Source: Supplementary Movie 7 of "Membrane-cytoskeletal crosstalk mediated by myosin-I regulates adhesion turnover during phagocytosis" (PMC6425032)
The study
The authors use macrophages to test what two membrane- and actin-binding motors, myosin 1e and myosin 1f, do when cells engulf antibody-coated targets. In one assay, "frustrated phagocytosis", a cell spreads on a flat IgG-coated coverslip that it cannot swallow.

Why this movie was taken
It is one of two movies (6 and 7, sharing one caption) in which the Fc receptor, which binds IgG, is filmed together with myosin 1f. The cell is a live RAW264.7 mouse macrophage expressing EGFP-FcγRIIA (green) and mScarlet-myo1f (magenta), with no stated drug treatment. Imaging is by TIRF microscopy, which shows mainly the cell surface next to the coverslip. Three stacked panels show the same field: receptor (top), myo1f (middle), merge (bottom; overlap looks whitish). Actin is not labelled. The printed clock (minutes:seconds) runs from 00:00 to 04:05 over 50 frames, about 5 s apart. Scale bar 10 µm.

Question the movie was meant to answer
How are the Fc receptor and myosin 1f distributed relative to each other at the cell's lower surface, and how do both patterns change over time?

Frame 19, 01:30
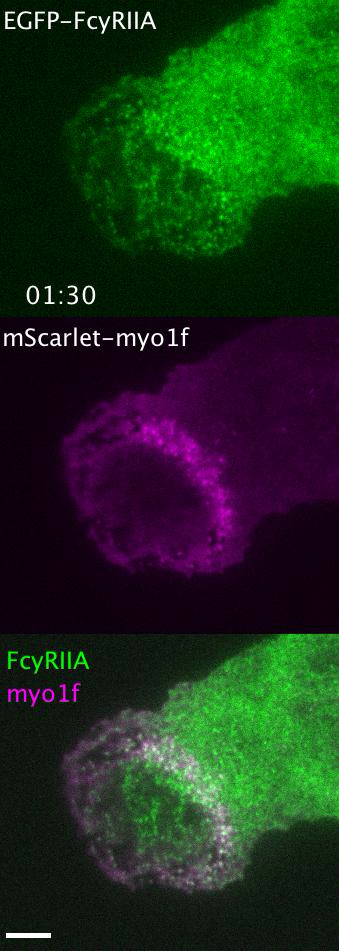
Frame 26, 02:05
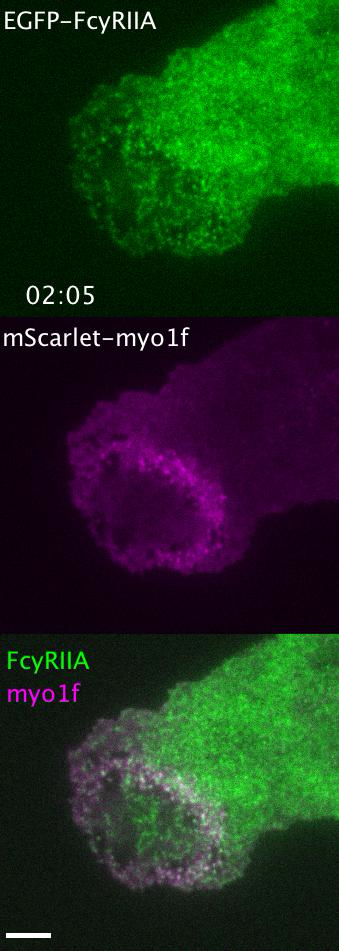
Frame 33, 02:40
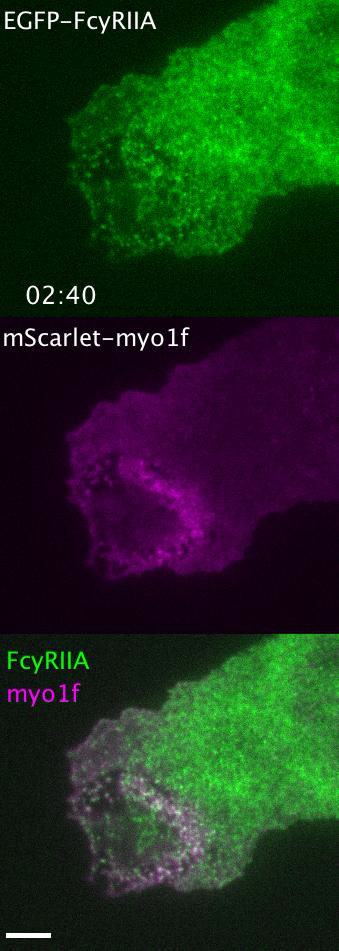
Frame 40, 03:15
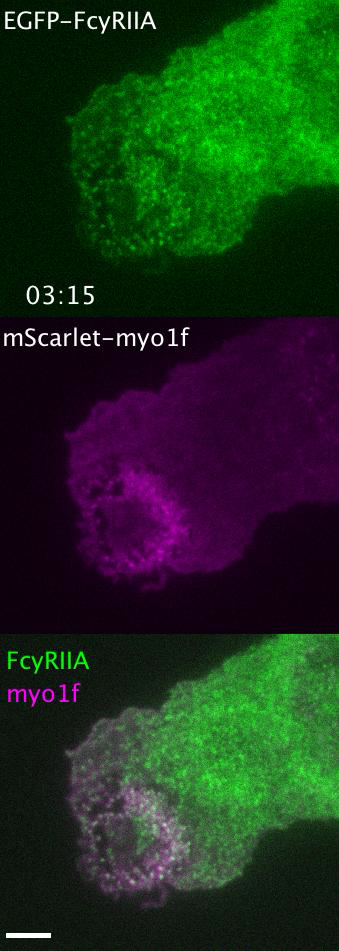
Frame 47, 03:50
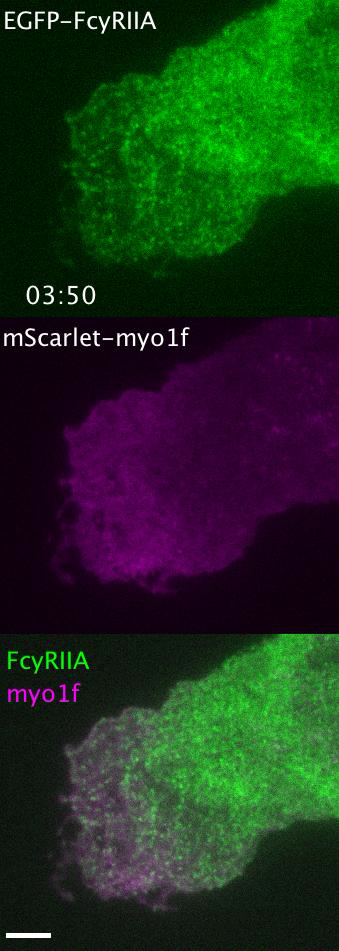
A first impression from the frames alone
Myo1f band travels inward over attached membrane although its individual foci stay in place. The band sweeps across the contact from about 01:30 and fills the centre by 03:30. The outer contact border hardly moves, and foci stay put for 10-15 s while the band passes them (notes). This looks like local assembly and disassembly relayed inward, in the geometry of a closing cup rim, with no target enclosed. Actin rings or waves are known in spreading macrophages. What is worth a second look is an inward-closing front in which myo1f and receptor puncta assemble and disassemble together. The wave mechanism is inferred, because neither actin nor lipids are labelled.

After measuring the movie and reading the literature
Myosin band sweeps across fixed receptor spots
In one macrophage, a band of myosin 1f closes inward under the cell not by dragging its bright spots but by lighting up new ones ahead and losing old ones behind, over receptor spots that stay put and fade less completely - a behaviour the authors already described.

What is not tested comes first. This movie has one cell, one sweep, no actin or lipid label and no inhibitor, so the mechanism is inferred. Individual foci were not tracked.

The macrophage carries a band of small adhesions containing myosin 1f and Fc receptor. The band starts on the cell-body side of the contact and closes toward the lower free edge. The first reader proposed that it travels while its spots stay in place, and that myosin and receptor spots assemble and disassemble together.

The first part holds. The band moves inward on 4 of 4 lines, 15-24 um at 7-8 um per minute, while the contact area does not shrink. In 31 patches where the band had moved measurably in 15 seconds, the fine pattern correlated better at its old position than at the band's new one in 28 for myosin and 31 for receptor. Only 1 and 0 patches moved with the band. Myosin patches match best at their old position in just 13 of 31, against 6 by chance; the rest have turned over too far to place. By 30 seconds myosin is at chance (6 of 32, null 5), whereas receptor is still fixed in 27 of 32. Fixed myosin spots are therefore supported for about 20 seconds.

The second part needs correcting. The two signals rise together, but after the band passes, myosin keeps 11% and receptor 25% of contrast at myosin foci (229 foci, receptor higher at 7 of 8 time points); at receptor foci it is 15% and 42% (326 foci, 8 of 8). So receptor fades substantially, but less completely. Some receptor sites existed earlier and others appear with the band. Changing membrane height, which the paper reports around adhesions, may contribute to brightness.

An inward sweep over fixed spots recurs in 1 of 5 other movies, the wild-type actin wave of Movie 13. Fixed spots under moving bands recur in all 3 movies tested for it, including cells lacking both myosins, and in outward-moving rings. Stationarity thus neither depends on these myosins nor marks inward closure.

The paper already describes this: adhesions form quickly and disassemble as waves move or collapse, and Fig. 6a plots an inward sweep. The published reviewer response on Movie 7 says receptor clusters are fixed, brighten as the actin-myosin wave passes and dim without fully disassembling, unlike actin or myosin. Similar waves are known in Dictyostelium and U2OS cells.

What is left is one cell's numbers, and the open question of what sends the wave inward.

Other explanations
1) Contraction or retrograde flow dragging foci: predicts texture at the envelope shift; found in 1/31 (myo1f) and 0/31 (FcR) patches at 15 s; the footprint does not shrink. FcR clusters on mobile IgG do move centrally (PMC4789268). About 3% as main cause. Myosin II setting wave speed is untested.
2) TIRF height (a moving zone of close contact brightening fixed spots): the local FcR mean rises with the band (109 to 124), dark patches sit at its edge, and the paper shows membrane lifting around adhesions (Fig. 7d-h). So height can contribute to brightness in both channels. Against it as sole cause: the two channels keep different fractions (0.11 against 0.25 at the same foci). Not excluded without a membrane label; about 9%.
3) Fixed-pattern noise or codec: the null gives 4-6 zero hits of 26-32 for myo1f, so a minority of hits is background; it cannot explain 24-27 for FcR or 13 for myo1f. Part of the FcR stationarity may be the general static FcR pattern (body correlation 0.59 at 50 s). About 3%.
4) Receptor and myo1f assemble and disassemble fully together: they rise together and FcR loses 58-75% of its contrast, but FcR keeps more than myo1f, as the authors state.

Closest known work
Nearest: PMC6425032 (source, opened): same phenomenon for actin, and stated for myo1/FcR about this very movie in the reviewer response. Left as new: numbers for one cell only.
PMC2851664 (opened): Dictyostelium circular waves treadmill at about 100 nm/s, can reverse, myosin-IB at the front; different organism.
PMC3206032 (opened): adhesive F-actin waves in U2OS with stationary integrin speckles; different receptor, 1.6 um/min.
PMC12111861 (opened): review of macrophage frustrated-phagocytosis waves.
PMC8585483 (opened): phagocytic teeth on beads, some stationary but more commonly moving at 5.6 um/min - a contrast to the fixed foci here.
PMC4789268 (opened): FcR clusters move centrally on mobile IgG; contrast.
PMC13142426 (opened): myo1e/f in phagocytic podosome rosettes.
PMC149981: could not be opened. Masters et al. 2016 not found by search.

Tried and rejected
Drift, saturation, bleaching, repeated frames. Transport of foci. My first claim that both textures are stationary 'to 30 s' is narrowed: for myo1f it rests on averaged maps, and fails patch by patch at 30 s (6/32, null 5/32). First patch count, with larger tolerance for the envelope match, gave the same picture (13/31 zero, 2/31 envelope). The earlier wording 'persistent receptor grid' is weakened: FcR retains 25-42%, not all, and at myo1f foci it was near zero 50 s earlier. The 10 s halving time is biased by peak selection. Movie 6 polar radii fail at 0 and 45 degrees. Patches share one cell and neighbouring times, so they are not independent replicates.

